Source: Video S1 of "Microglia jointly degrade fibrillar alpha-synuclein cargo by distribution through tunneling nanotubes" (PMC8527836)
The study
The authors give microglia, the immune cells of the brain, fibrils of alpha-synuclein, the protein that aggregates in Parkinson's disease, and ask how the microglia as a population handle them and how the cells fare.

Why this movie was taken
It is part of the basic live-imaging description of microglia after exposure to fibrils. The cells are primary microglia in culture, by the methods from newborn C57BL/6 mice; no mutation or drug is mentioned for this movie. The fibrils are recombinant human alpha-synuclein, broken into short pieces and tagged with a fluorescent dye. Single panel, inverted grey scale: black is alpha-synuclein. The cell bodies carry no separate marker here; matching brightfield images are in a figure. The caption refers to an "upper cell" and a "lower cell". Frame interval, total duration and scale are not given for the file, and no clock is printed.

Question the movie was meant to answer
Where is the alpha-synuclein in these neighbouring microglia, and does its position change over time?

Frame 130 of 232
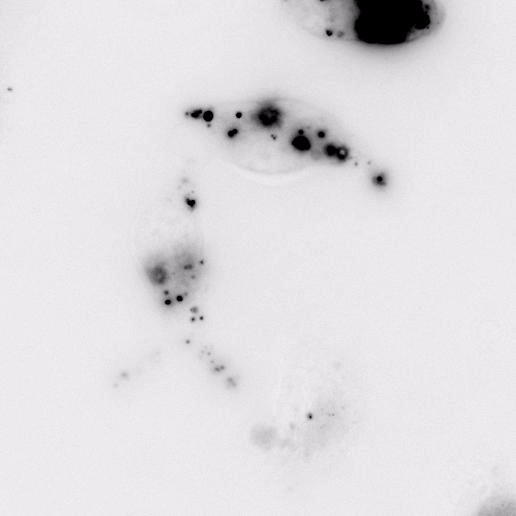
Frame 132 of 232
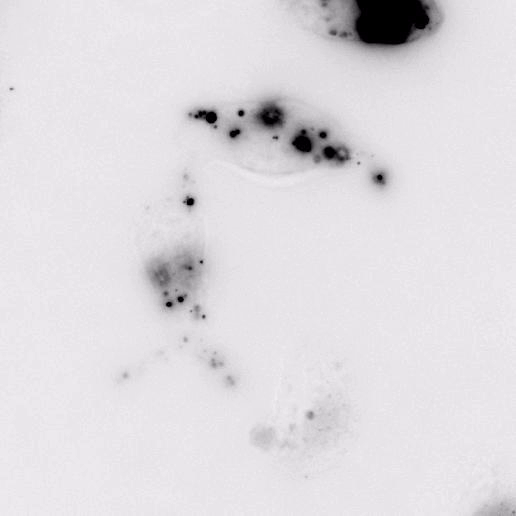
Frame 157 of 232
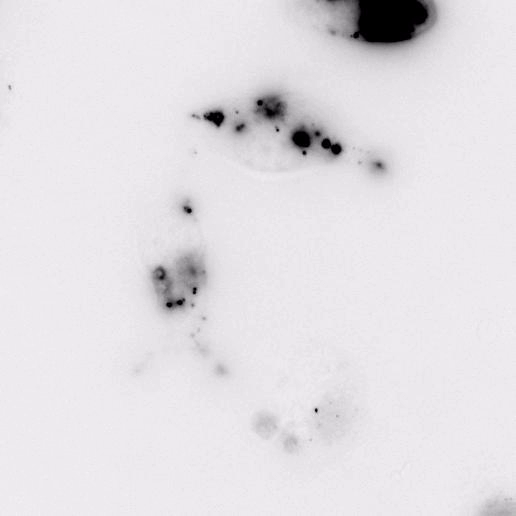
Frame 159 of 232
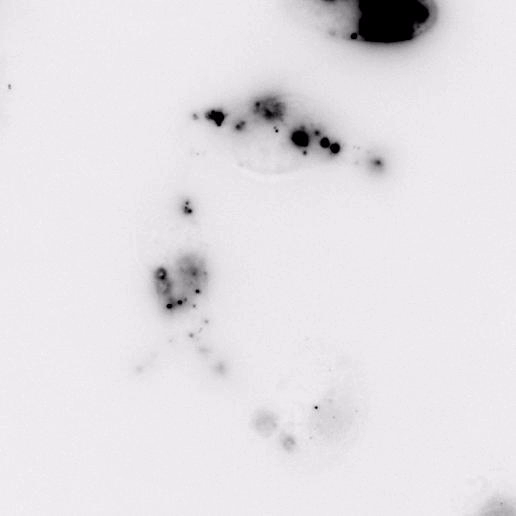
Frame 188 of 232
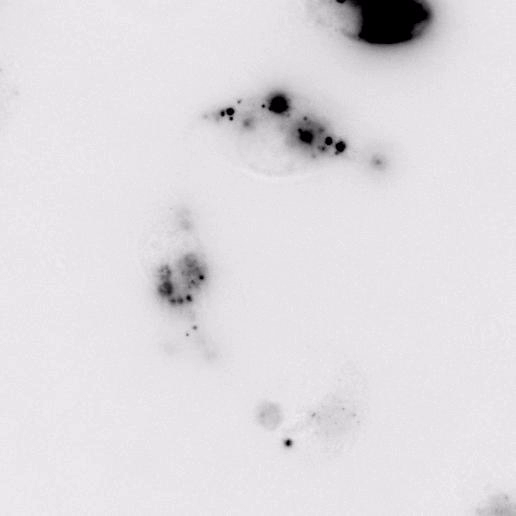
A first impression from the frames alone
Cargo divides unequally as the contact breaks: most stays with the lower cell, one small punctum goes toward the upper cell. Frames show a file of faint puncta on a tapering link above the main cluster (133-146). One punctum then lies alone on the upper cell's side (146-157), while the main cluster stays at the lower cell's upper end after the link is lost. Intercellular transfer of aggregates through thin bridges is known from other cell systems. A severed bridge that partitions cargo would be a handover without any punctum being seen to run across. A retraction fibre, or two simply overlapping processes, would look the same.

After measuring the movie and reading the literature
Parting microglia leave a speck in the gap
In one pair of touching immune cells pulling apart, nearly all of the Parkinson's protein at their contact stays by the lower cell, while a tiny speck worth at most about three percent appears in the gap and later fades without being seen to join the upper cell.

The claim needs three things that this file cannot give: membrane continuity, ownership of the link, and arrival of cargo in the upper cell. It also rests on one separation in one pair of cells, and none of the three other movies can test it.

What is seen is modest but real. Two microglia loaded with alpha-synuclein part after a contact. Small specks appear above the main cluster in 40 of 50 frames at 133-182, against 2 of 50 before and 0 of 50 after, and in none of ten empty boxes. They hold at most 1-3% of the cluster's signal. The cluster goes down while a speck goes up about 20 pixels, 6 of which are the upper cell's own shift.

The track itself speaks against a simple handover. Followed automatically, the speck rises to frame 147 and then falls back toward the cluster by 152, while a second, dimmer one carries on upward. That one turns back and fades in the gap by about 183, and is not seen to join the upper cell's cargo. Weak specks were on the upper side earlier too.

Who held the cluster? The authors' brightfield overlay of this field at 43:30, matched by puncta to about frame 130, has it at the apex of a rounded lower cell, with a pale veil still reaching the upper cell. Its distance to the lower cell's other cargo had been shrinking since frame 60. The link's contrast then fades gradually, without a sharp break. This comes close to the first reader's own refuting condition, but without a membrane label it does not settle it.

My reading, about 65%, is ordinary withdrawal that leaves specks in a thin remnant. Overlapping processes are about 17%, and a severed open bridge about 10%. Two facts cut against my reading: the specks appear just as the link thins, and the cluster formed near frame 85 from two groups, one beside the upper cell's cargo at the start. An earlier crossing, as the authors describe, is therefore open.

The nearest work is the source paper: transfer at short thick contacts, retraction after transfer in vivo, and cargo shuttled back to the soma. Its Figure 2H stops just before this event. Astrocytes pass aggregates by contact and thin tubes. What remains new is a leftover speck in one pair, so interest is low. Differently dyed fibrils in the two cells, with membrane labels, would decide it.

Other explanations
1. Open bridge severed, dividing shared cargo: about 10%. For: timing of the specks, opposite movements, a real physical link in brightfield. Against: cluster at the lower cell's apex beforehand; gradual fade; first speck falls back; no arrival in the upper cell; continuity untested.
2. Two overlapping or end-to-end processes, each with its own specks: about 17%. For: two specks at 148-152 moving opposite ways, signal drop, weak specks on the upper side earlier. Against: at 133-147 the speck seems to come out of the file just above the cluster.
3. Material left outside cells, on a retraction fibre or the dish: about 6%. For: it turns back and fades in the gap. Against: for about 25 frames it drifts the way of the upper cell.
4. Noise, compression or display: about 2%. Against: 0 of ten empty boxes.

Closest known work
Nearest, PMC8527836 (source, passages and figures opened): same cells and movie; transfer, then disconnection and retraction in vivo, and shuttling of cargo back to the soma. Left as new: only the leftover specks at one separation.
PMC5719970 (passages opened): live astrocytes pass very large alpha-synuclein inclusions by direct contact and smaller ones by thin tubes. Differs: other cell type; no split at separation in the passages read.
PMC10195781 (passages opened): neuronal and microglial lines, alpha-synuclein biased toward microglia, cargo moving both ways along one tube. Differs: run-through transport.
PMC5591308 (passages opened): membrane aggregates run along nanotubes of cancer cells; nothing on breakage in the passages returned.
PMC7994562 (abstract only): the midbody is inherited by one daughter when a division bridge is cut; similar in logic only.
PMC9023195 (abstract only): vesicles form on retraction fibres, an ordinary route to specks in a gap.

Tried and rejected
Noise or compression as the source of the specks: rejected (ten empty boxes; blocks before and after). Drift alone: explains about 6 of 20 px. One continuous rising speck: automatic linking falls back at 148-152. A sharp break date: no step, halo confounds. Assigning the thin link to a cell from averaged frames: not possible. A 30 s interval: late panels fit about 20 s better. Six searches returned no title or abstract describing cargo partition at a breaking nanotube. Cannot be run here: membrane continuity, z-position, a dye per cell.

